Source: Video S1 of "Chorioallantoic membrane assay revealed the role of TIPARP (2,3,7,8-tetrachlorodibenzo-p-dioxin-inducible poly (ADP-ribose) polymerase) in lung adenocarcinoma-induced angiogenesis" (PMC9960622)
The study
The authors place human lung adenocarcinoma cells (A549 derivatives), or organoids made from them, on the CAM, the respiratory membrane of the chick embryo, and examine invasion and blood vessel growth around the graft.

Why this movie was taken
It is the control without transplantation, for comparison with films of CAMs carrying grafts. The CAM received sphere formation medium only, with no tumour cells. In this assay, material is put on the CAM on embryonic day 10 and eggs are kept until day 15; the exact day of this film is not stated, but is probably day 15. It is a live, magnified colour view of the membrane taken with a TOKU Capillaro capillary microscope, which lets moving red blood cells be seen inside vessels. No dye or fluorescent marker is mentioned; colours are those of the tissue and blood. Single panel; a later part is labelled "high power field". Frame interval, duration in real time and scale are not given.

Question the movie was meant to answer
What do vessel shape and blood flow look like in a CAM without a graft?

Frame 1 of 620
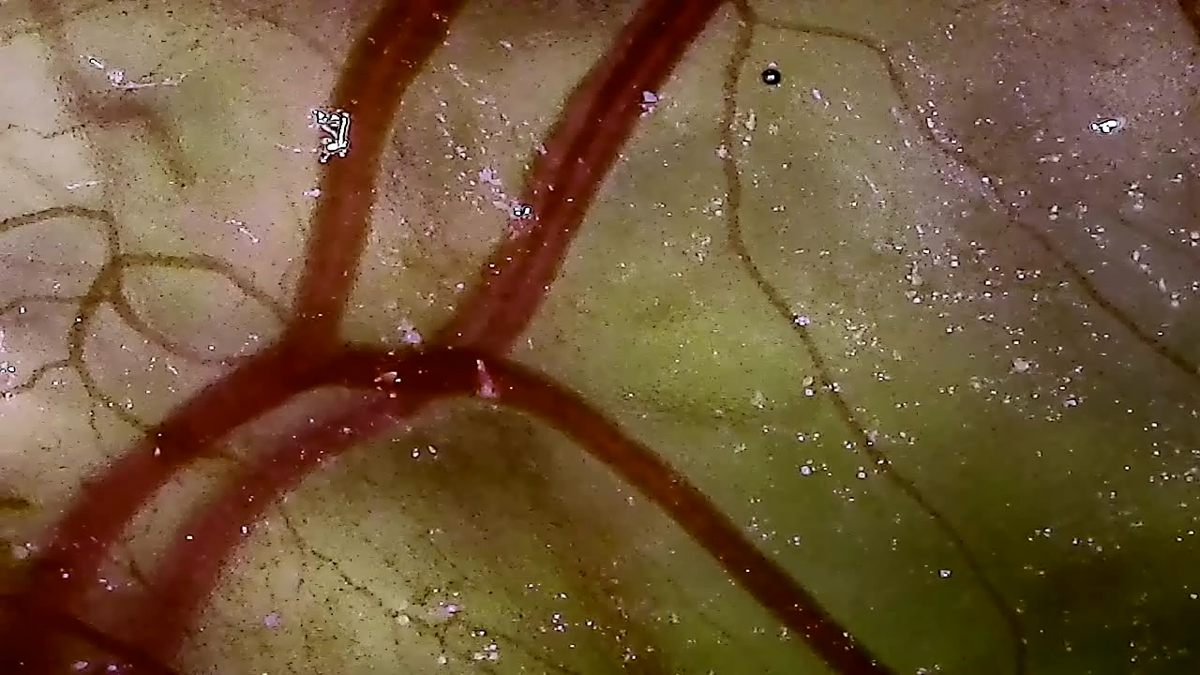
The chorioallantoic membrane is the chick embryo's lung: chorion and allantois fuse into a thin sheet in which vascularised mesenchyme lies between two epithelia. In normal development, the embryonic heart drives oxygen-poor blood through allantoic arteries into a dense capillary plexus under the shell, where nucleated red cells load oxygen, and veins return brighter blood to the embryo. Endothelial cells line these vessels, and flow and growth factors such as VEGF shape their branching. A tumour graft could exploit that responsiveness, so this membrane, given medium alone, shows the baseline vessel form and flow.

Here the membrane has an established, blood-filled hierarchy. Haemoglobin makes the contrast: broad trunks are deeply red and smooth-walled, while thin vessels, with a shorter blood path, look paler. Beside the trunks, small vessels converge on a node and some run up to a large vessel, probably as feeders or tributaries. Two long, fine vessels cross the other side with few branches. Below the main junction, a darker and a paler trunk run side by side, possibly an artery and vein, though depth could also explain the difference. No vessels visibly converge on a focus, and no obvious haemorrhage appears. The capillary plexus is unresolved, and one still cannot show flow or its direction.

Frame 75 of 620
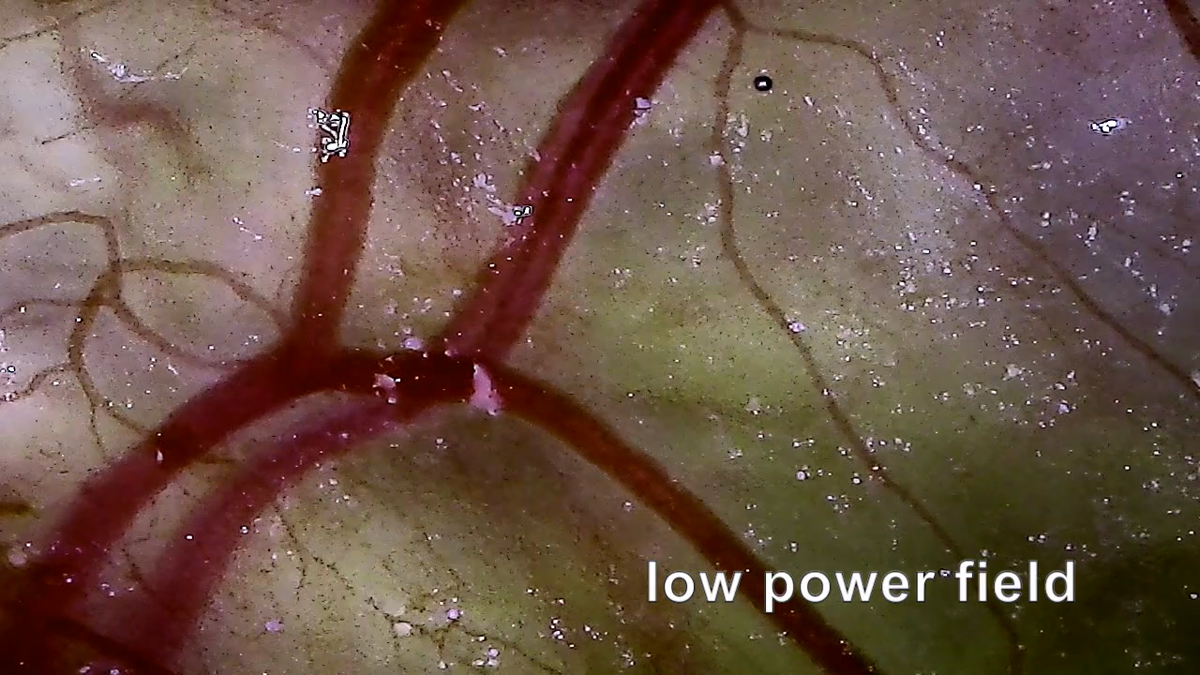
The resting circulation holds its form while blood already streams through it: every trunk and fine branch keeps its course, calibre and connections, with no sprouting, regression or leakage. In the small converging network, the grain of the red-cell columns advances steadily. It runs from a fine branch on the side away from the trunks into the lower limb, up the limb to the node, and from the node along the upper arc toward the trunk beside the main junction, crossing the arc in roughly 25 to 30 frames. Blood collecting from small branches into a large vessel is the venous pattern, so this trunk is probably a vein.

Texture on the trunk descending from the junction also slips toward the junction, as a tributary's would, though cells in overlying capillaries could give the same motion. The two long fine vessels show no traceable motion, perhaps because cells there move too far between frames.

Blood and tissue shift in tint together, so this is probably a camera change and not a rise in oxygenation. The long fine vessels drift more than the network, so the soft membrane may be flexing, although probe tilt would look similar. Lengthwise darker and paler bands in the large upper trunk could be unmixed streams or overlapping vessels.

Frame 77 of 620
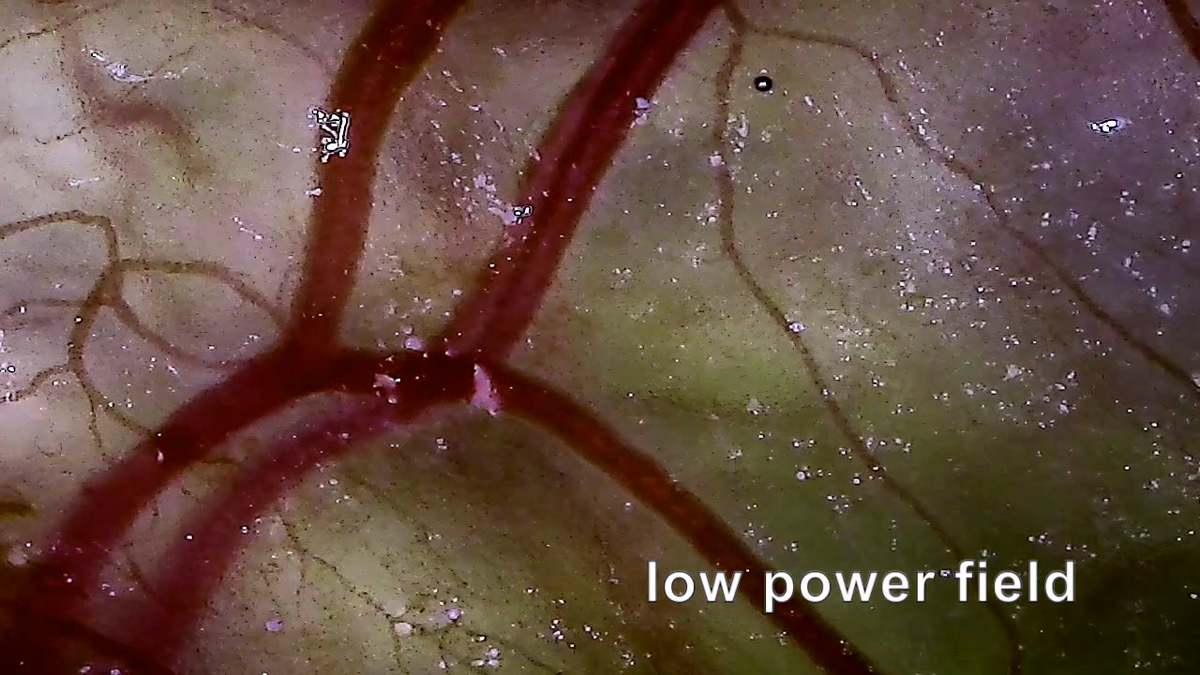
The membrane's circulation is unchanged over these two frames: the trunks, the small converging network and the long fine vessels keep their calibre and connections, and no vessel constricts or leaks. So brief an interval says nothing about growth, and a single step is too short to follow blood on its own, although vessels staying evenly filled fits the drainage through the network seen just before.

Blood and surrounding tissue dim and lose the tint together, which strengthens the earlier reading of a camera shift rather than a change in haemoglobin oxygenation.

The lengthwise bands in the upper trunk remain, with slightly altered contrast, and the trunk descending from the junction now shows a faint inner streak. Shifting streams of red cells could do this, but so could the exposure change. Dark grains speckle the tissue as well as the small vessels, so a single grain cannot be taken for a red cell; only the shared movement of the grain along a vessel reports flow.

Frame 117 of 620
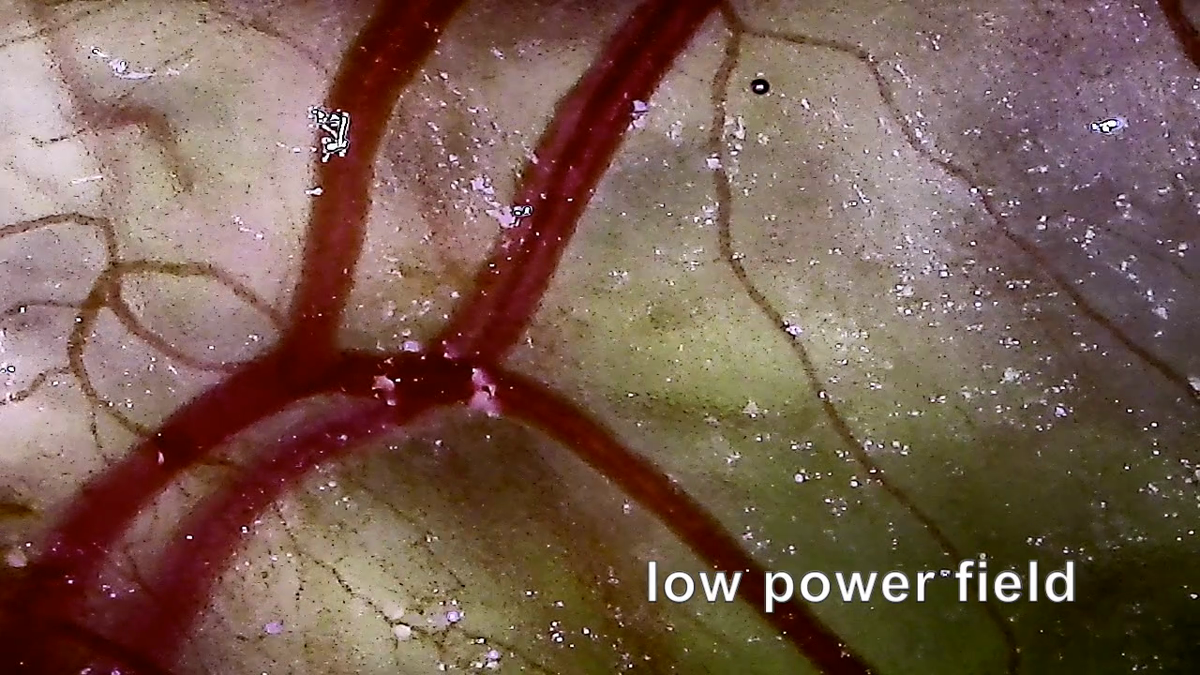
The membrane's circulation stays in its resting state, with blood draining through the converging network as before. Red-cell columns still move from the fine branch up the lower limb to the node and on toward the trunk, and texture on the descending trunk still slips toward the main junction. No vessel sprouts, constricts or leaks, so wall tone is not changing enough to show at this magnification.

The lower limb has a longer supply than it first seemed. A small vessel in the tissue below the main junction appears to pass across the paler trunk, bridge the gap, cross the darker trunk at a spot of doubled absorption, and continue into the limb. Blood in the limb already runs toward the node at its trunk end, which fits arrival through this crossing rather than an origin in the trunk beside it.

The long fine vessels drift slightly together with the surface specks near them, while the junction moves less. Tissue and surface moving together means the vessels are carried, not remodelled. Streaks persist in the upper and descending trunks; layered red-cell streams, light on a curved wall or overlapping vessels could produce them.

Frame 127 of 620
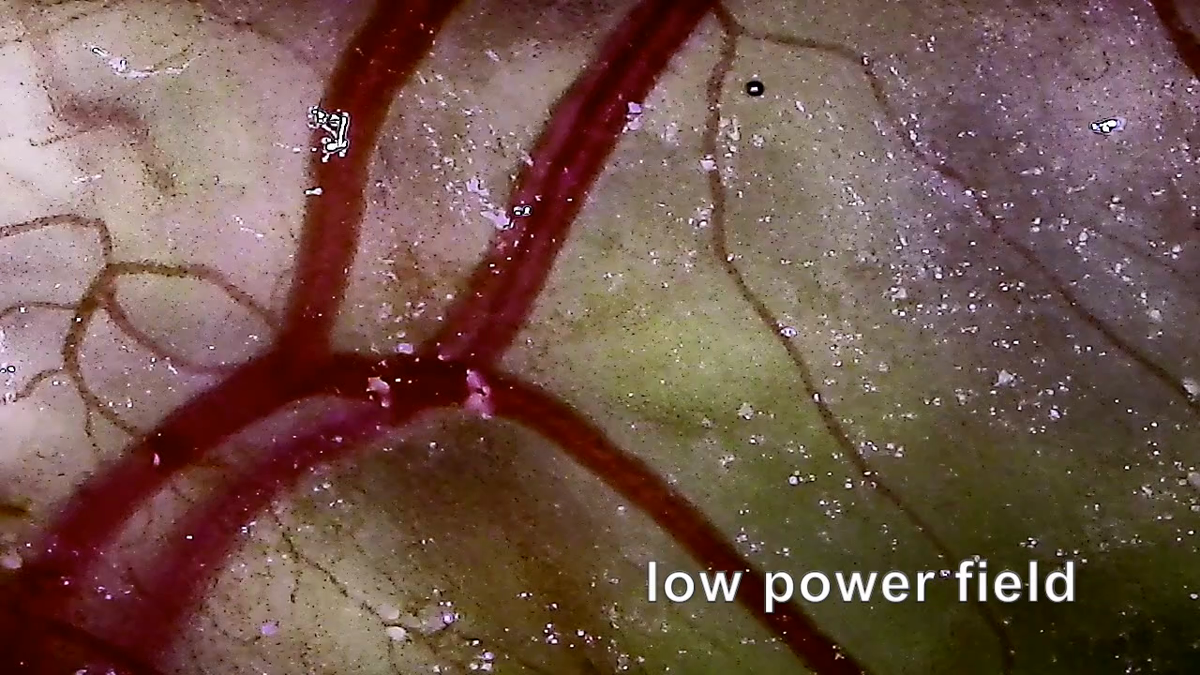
The membrane's circulation holds steady while the background beneath it changes. Tissue below the main junction and around the long fine vessels darkens abruptly at the start, by about a third, then partly lightens, whereas tissue farther toward the outermost vessel hardly changes. Trunks and branches keep their calibre and connections, though they darken as well. A patch that darkens without any vessel widening or blood spreading from it argues against congestion or haemorrhage. Because the shading is uneven, the embryo or fluid under this translucent sheet has probably shifted; skeletal contractions of the embryo are a known source of movement in CAM imaging (PMC6303259). A change in lighting or exposure is the main alternative, since no embryonic part is recognisable.

The junction, the small converging network and the fine vessels all jump a similar short way just as the shading changes. This shared jump differs from the earlier slow, uneven drift and fits a push on the whole membrane, or a knock to the probe.

The upper trunk's lengthwise bands survive the changed background, which makes a vessel-related origin likelier, but whether they are blood streams or overlapping vessels remains open.

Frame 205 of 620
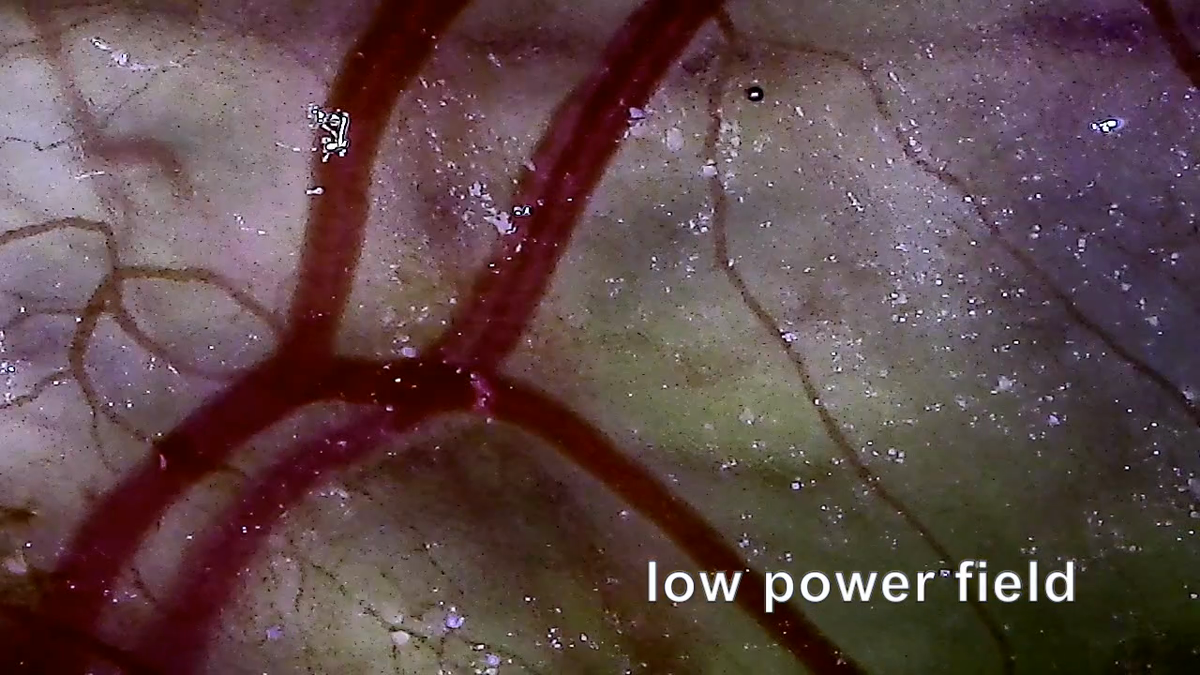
Tissue beneath the membrane is moving while the superficial circulation keeps draining. The clearest evidence is a blurred, blood-filled vessel above the small converging network: it slides toward that network, returns almost fully, then advances further. The network's node sways in step with it but only about a quarter as far. The blur and larger swing suggest that this vessel lies deeper, perhaps in the allantoic wall or on another membrane folded below, and that embryo or fluid movement there also tugs the sheet above. Tilt of the view could add to the difference through parallax. The changing shape of the blurred vessel probably reflects tilt and focus, not constriction.

The movement does not interrupt perfusion. Red-cell columns still run from the fine branch up the lower limb to the node and along the upper arc to the trunk, at about the same pace as before, and texture on the descending trunk still moves toward the junction. Trunks and fine branches keep their calibre and connections, with no leakage. The late cooler tint affects blood and tissue alike, so it does not show a loss of oxygenation. Lengthwise streaks in the upper trunk persist.

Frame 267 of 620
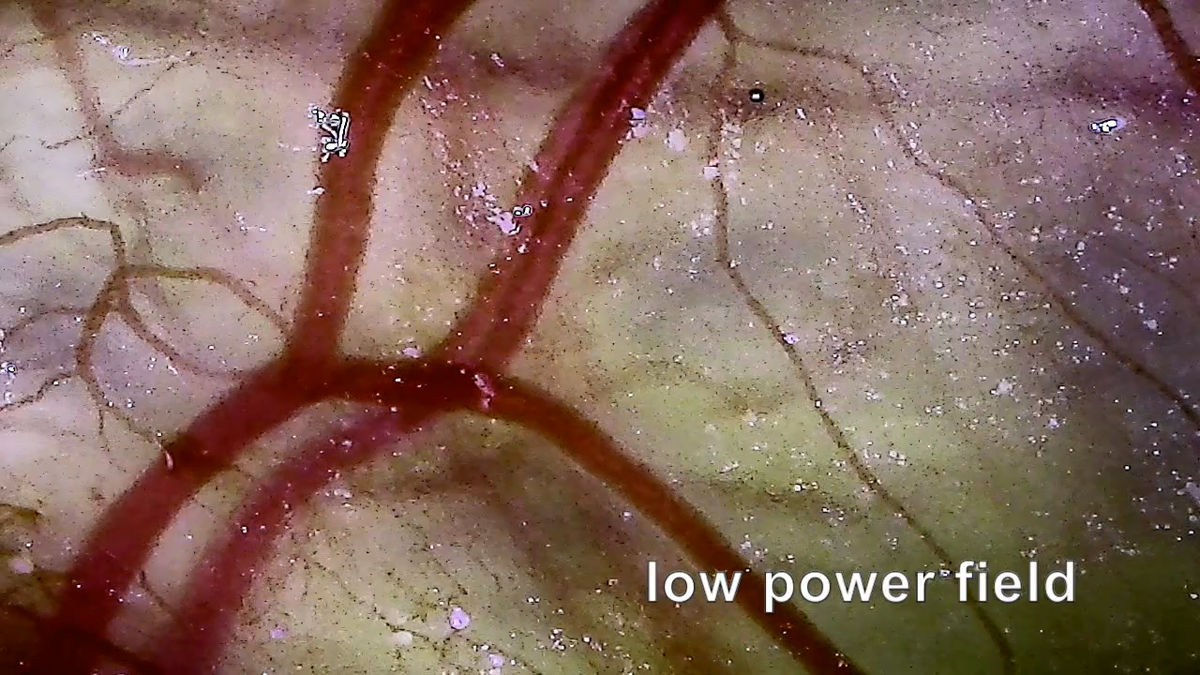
Tissue beneath the membrane keeps shifting while the superficial circulation holds steady. The blurred vessel above the converging network moves back partway about midway through the interval, then advances again and ends looking straighter, with the network swaying a little in the same rhythm. Shadows behind the trunks and fine vessels rearrange as well, which supports movement of the embryo or fluid below.

A faint, thin vessel alongside the outermost fine vessel stands out more clearly for a while. It has been there from the start and keeps its place beside its neighbour, so it is an existing small vessel gaining contrast against a changing backdrop, neither a sprout nor a deeper vessel rising into focus.

Flow continues through the network without reversal: red-cell columns still run up the lower limb to the node and out along the upper arc to the trunk, and texture on the descending trunk still slips toward the junction. Late on, blood and tissue brighten and warm in tone together, so this does not report oxygenation. Trunks and branches keep their calibre and connections, without visible leakage. The upper trunk's lengthwise streaks remain.

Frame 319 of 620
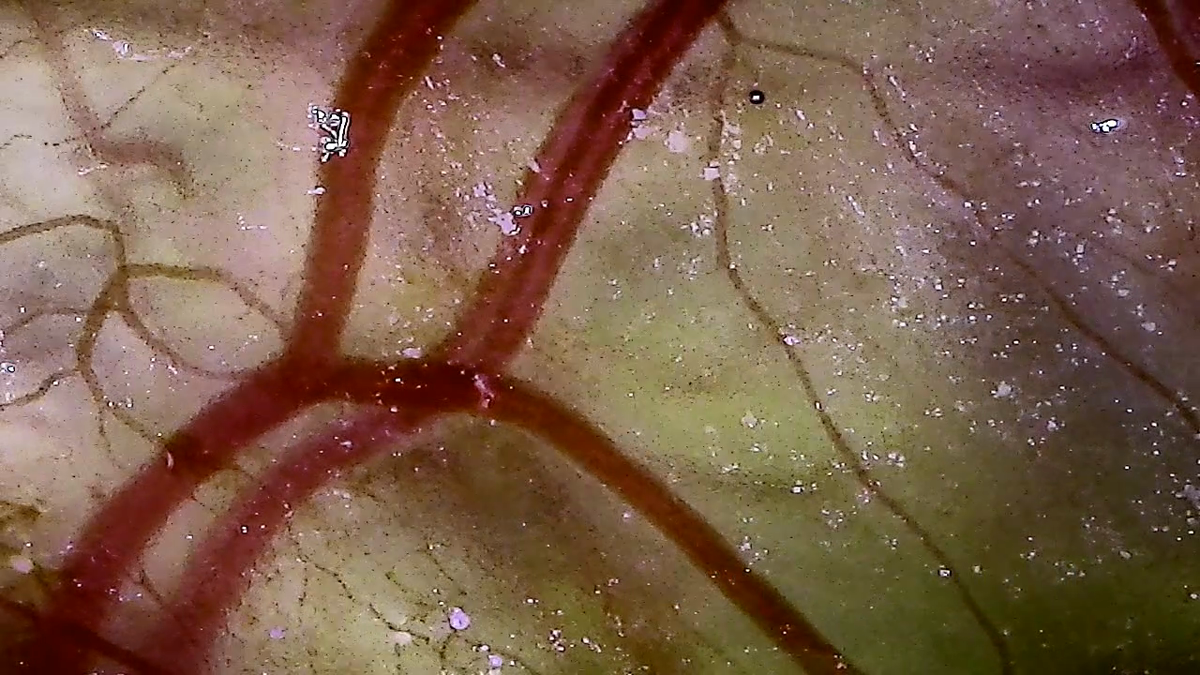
The superficial circulation remains intact and flowing while tissue beneath it keeps moving. Late in the interval, a dark area spreads behind the outermost fine vessel, and part of that vessel loses contrast and becomes harder to see. It keeps its course on either side, so its blood is probably masked by a darker backdrop; nothing suggests that the vessel has closed or regressed. The blurred vessel above the converging network also changes from a fairly straight end to a hooked one, while the network keeps its branching. This again fits a deeper vessel being tilted or folded, probably by the embryo or fluid below, rather than remodelling.

Blood in the network still runs up the lower limb to the node and out along the arc to the trunk, so neither the tilt below nor the changing light reflects a fall in perfusion. Blood and tissue dim and then brighten together, which does not report a change in blood content or oxygenation. As brightness returns, a paler lengthwise stripe shows more clearly between two dark bands in the upper trunk. Layered streams remain possible, but light on the curved wall or overlapping vessels could look the same. Trunks hold their calibre without visible leakage.

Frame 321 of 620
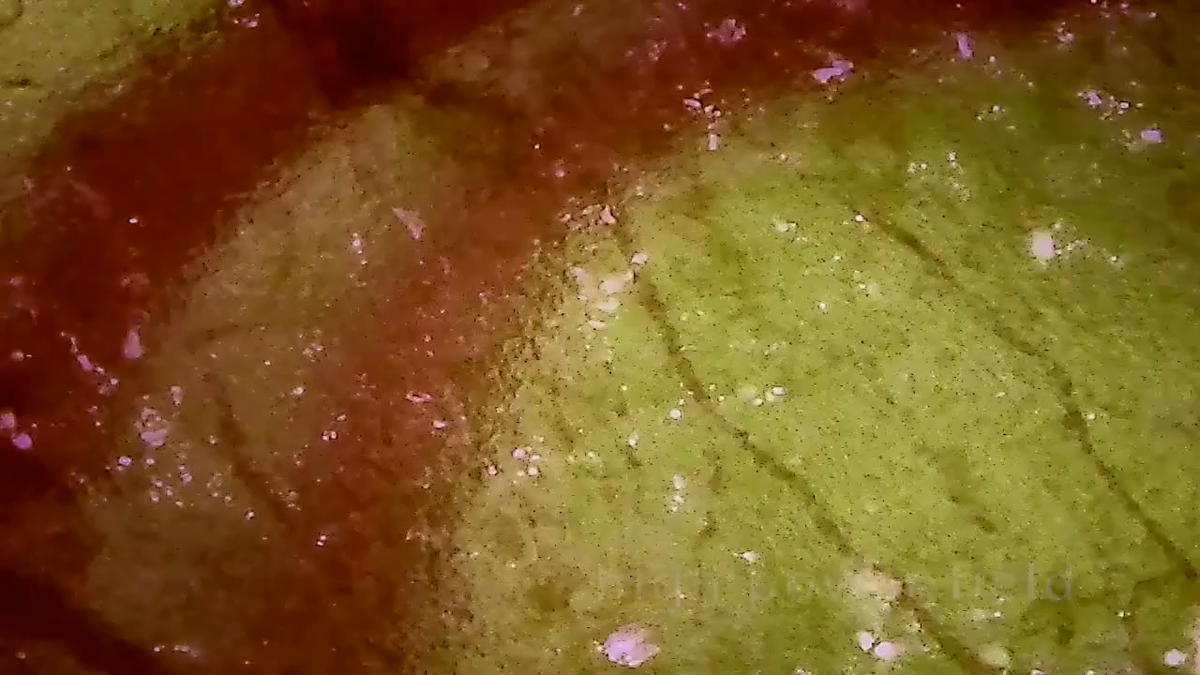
The film cuts here to the high power field, so the abrupt change is in magnification and not in the vessels: nothing widened, bled or regressed. The view is the pair of trunks below the main junction, enlarged about threefold: the same darker and paler trunks enclose the same pale island with its single fine vessel, and the same fine vessels cross the tissue beyond the paler trunk.

At this scale the circulation separates into two classes. The two trunks, packed with red cells, absorb light strongly through their depth and look almost uniformly dark, while slender vessels hold so little blood that they are faint. The central fine vessel beyond the paler trunk is the one that appeared at low power to cross both trunks toward the converging network. Some fine vessels look uneven and interrupted along their length. Gaps between red cells could cause this, but dipping out of focus or image noise would look similar.

The trunks' soft edges and the reddish veil beside them probably reflect curved walls, defocus or deeper blood; leakage cannot be judged from this view alone. The capillary plexus remains unresolved, and so soon after the cut no flow can be read.

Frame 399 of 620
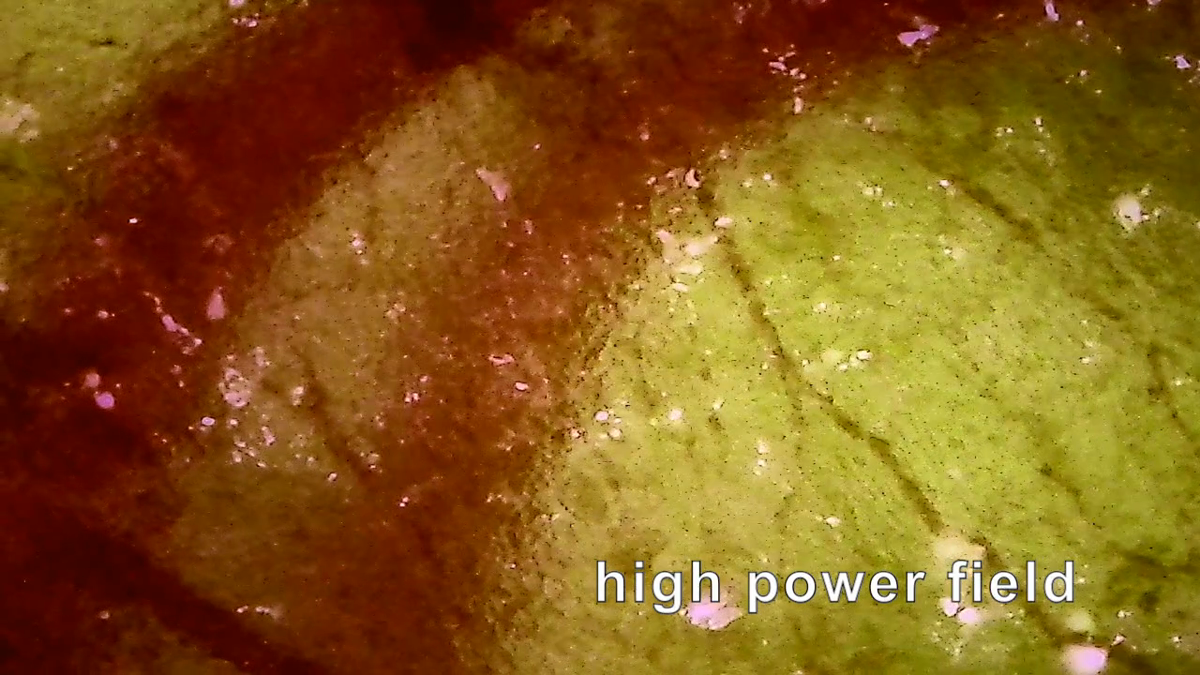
Red cells visibly travel along the finest vessels, and their direction can be read. In the side branch below the bend of the central fine vessel, a pale gap enters from the far end and climbs to the bend, followed by a dark segment that lengthens into a thin line before the branch pales again. Gaps and clumps all move toward the bend, crossing the visible branch in roughly 20 to 25 frames, so the branch drains into the central vessel instead of being fed by it. Trains of red cells separated by plasma explain this. Nearby tissue along the same path shows no such travel, which rules out drift or focus as the cause.

The fine vessel in the pale island carries cells toward the darker trunk at a similar pace. The central vessel stays largely filled and its grain shifts toward the trunks, too fast to time with confidence. The outermost vessel breaks into dark stretches and pale gaps without traceable motion.

The branch refills along its old course, so it is an existing vessel, not a sprout. Vessels and surface specks drift together, so membrane or probe moved. The broad trunks remain blood-filled without visible leakage.

